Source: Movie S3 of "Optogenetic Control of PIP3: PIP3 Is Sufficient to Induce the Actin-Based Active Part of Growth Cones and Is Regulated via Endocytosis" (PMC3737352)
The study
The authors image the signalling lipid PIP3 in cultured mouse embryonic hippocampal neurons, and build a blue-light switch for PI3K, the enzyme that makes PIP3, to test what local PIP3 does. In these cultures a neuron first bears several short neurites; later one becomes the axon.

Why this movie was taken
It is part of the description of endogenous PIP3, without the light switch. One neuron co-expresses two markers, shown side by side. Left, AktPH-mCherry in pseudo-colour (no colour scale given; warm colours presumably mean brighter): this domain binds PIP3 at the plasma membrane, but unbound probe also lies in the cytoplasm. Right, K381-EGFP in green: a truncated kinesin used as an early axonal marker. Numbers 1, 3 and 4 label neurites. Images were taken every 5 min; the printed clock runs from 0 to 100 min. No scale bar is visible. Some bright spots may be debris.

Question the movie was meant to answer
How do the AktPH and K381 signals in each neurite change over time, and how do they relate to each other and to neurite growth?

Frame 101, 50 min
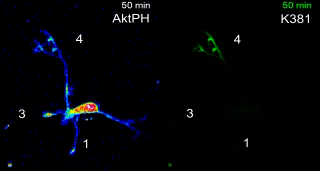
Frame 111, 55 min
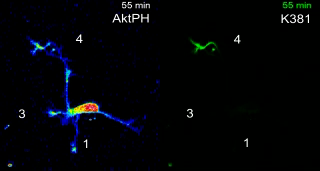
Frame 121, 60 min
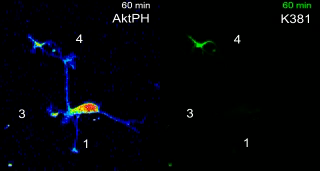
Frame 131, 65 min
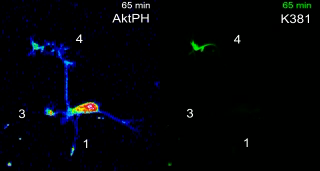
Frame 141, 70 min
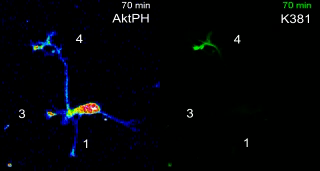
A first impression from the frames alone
A K381-free AktPH patch with a frayed, growth-cone-like protrusion travels outward along neurite 4. Frames show an AktPH patch low on the shaft at 50 min. Similar patches then sit farther out at 55 min, at the bend at 60 min, just beyond it at 65 min and probably in the arbor at 70 min. Each carries side protrusions, and those on the shaft lack visible K381. Outward actin waves are known in such neurons (PMC4805541). The inference is that PIP3/PI3K activity rides with the wave, and that the wave does not need visible accumulation of this motor. The background does not mention PIP3 waves. Alternatives are independent patches, or cytoplasmic probe filling a moving bulge.

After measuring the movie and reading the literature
A PIP3-probe-bright bump on the young axon
In one neuron a small fringed swelling, bright for a PIP3-binding probe, appears on the shaft of the future axon and probably creeps outward for about ten minutes, most likely one of the travelling PIP3-rich "waves" that the paper itself already shows in other cells.

What cannot be tested comes first: this cell has no volume marker, no actin label and one image per 5 min. So neither raised PIP3, nor actin, nor the identity of one moving object can be shown.

What is seen: the shaft of neurite 4, the future axon, is smooth at 0-40 min. It then carries one bright, fringed AktPH patch at each of five time points, 45 to 65 min, while debris and soma stay within about a pixel. The patches are real.

Outward travel is only partly confirmed. Two of four steps go outward, 50 to 55 and 55 to 60 min, at about 1.9 and 1.8 um/min. The 45-min patch, which the first reader omitted, lies farther out than the 50-min one and on the other side. At 65 min the patch has stalled at the bend, where similar fans recur to 85 min. The order over five points is not significant (p 0.10). Arrival in the arbor at 70 min fails, because the bright arbor spot was there at 55 min (all).

Movie S2, sampled each minute, shows what such patches can be. One runs along the left neurite into neurite 7 over 69-78 min, plain by eye. Of seven candidate ridges, three beat a time-shift null and four did not. Thinned to 5 min, each S2 wave leaves one to three points, so two outward steps in S3 fit one wave but cannot prove it. The speed is near published actin waves at 2-3 um/min, yet below the source paper's 6-8 um/min. I hold a single outward wave at about 70%.

The K381 part of the claim is weak. The shaft loses this motor as it gathers at the tip, with or without a patch, and green sits at the display floor. In S2 before the axon call, three of three ridges carried more K381 than their flanks; afterwards it is near floor. So nothing here shows that waves run independently of the motor, and PMC4805541 reports kinesin entering neurites with waves.

The central inference, that PIP3 rides with growth-cone-like waves, is the source paper's own conclusion from other cells with cytosol-corrected images, and its Fig. 10B draws it. Only this event is unmentioned: Fig. 2 shows the cell at 0, 35 and 85 min and plots growth cones and length.

What is left is small: in two of two cells, a wave on a neurite already called the axon, with little or no visible marker motor on its shaft.

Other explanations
(1) Several separate patches aliased by 5-min sampling: about 25% for the 50-60 min steps, and more likely than not for the 45-min patch. For: wrong direction, opposite side, S2 waves that cross in 5-10 min. Against: one patch at a time, even steps.
(2) Unbound probe or extra membrane in a moving bulge: cannot be excluded in this cell and may explain part or all of the brightness; it leaves the moving structure intact. A membrane dye alone shows such waves (PMC5741660). Against, in other cells: cytosol-subtracted AktPH stays high.
(3) Local budding or filopodia at the bend: about 35% for the 60-85 min bend patches (y 59-64 at 60, 65, 75, 80, 85 min).
(4) Drift, debris or display artefact: below 3%.
(5) The wave runs independently of this motor: not supported by counts. In S2 before the axon call, 3 of 3 ridges had more K381 than their flanks (55 vs 18, 32 vs 23, 36 vs 26 of 255); after it, K381 is near floor or equal (11.2 vs 10.8, 2.2 vs 1.0, 2.0 vs 0.6, 0.8 vs 0.3). Volume of the bulge or bleed-through could give such excess.

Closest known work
Nearest: PMC3737352 (source, passages read, figures viewed): PIP3-rich anterograde waves with the same probe and cell type; differs in being other cells, stage 2, cytosol-corrected and faster. What is left as new is only the single unmentioned event in S3 and its timing after the axon call.
PMC4805541 (opened, passages): anterograde actin waves, 2-3 um/min; truncated kinesin-1 (CA-KIF5C) rises in a neurite after a wave, 34 of 35 entries coincide with one. Multipolar stage, F-actin not PIP3.
PMC5741660 (opened, passages): actin waves at 2-3 um/min, also visible with a membrane dye.
PMC13538037 (opened, passages): soma-born waves enter one neurite; polarized axons in slices acquired no waves. Differs: cortical neurons, slice.
PMC5372798 (not opened, abstract only): wave intervals scale with neurite width.

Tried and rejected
Row-wise peak tracking was pulled to the bend in early frames and replaced by median-subtracted patches. One S2 script failed on array shape. Unguided S2 peaks jump between structures and to drifting bright debris (97-108 min). The time-shift null rejected 4 of 7 S2 ridges at 0.05. My first statement that the whole S3 shaft was emptied of K381 from 40 min was too strong: the distal shaft kept it until about 50 min. Arrival in the arbor and a link to growth were dropped. Pseudo-colour was turned into an approximate rank with an assumed colour order, so ratios are not linear intensities. S2 speeds are given in px only (2.8-5.2 px/min for most ridges; rough scale about 0.9 um/px) because its scale was not measured well.

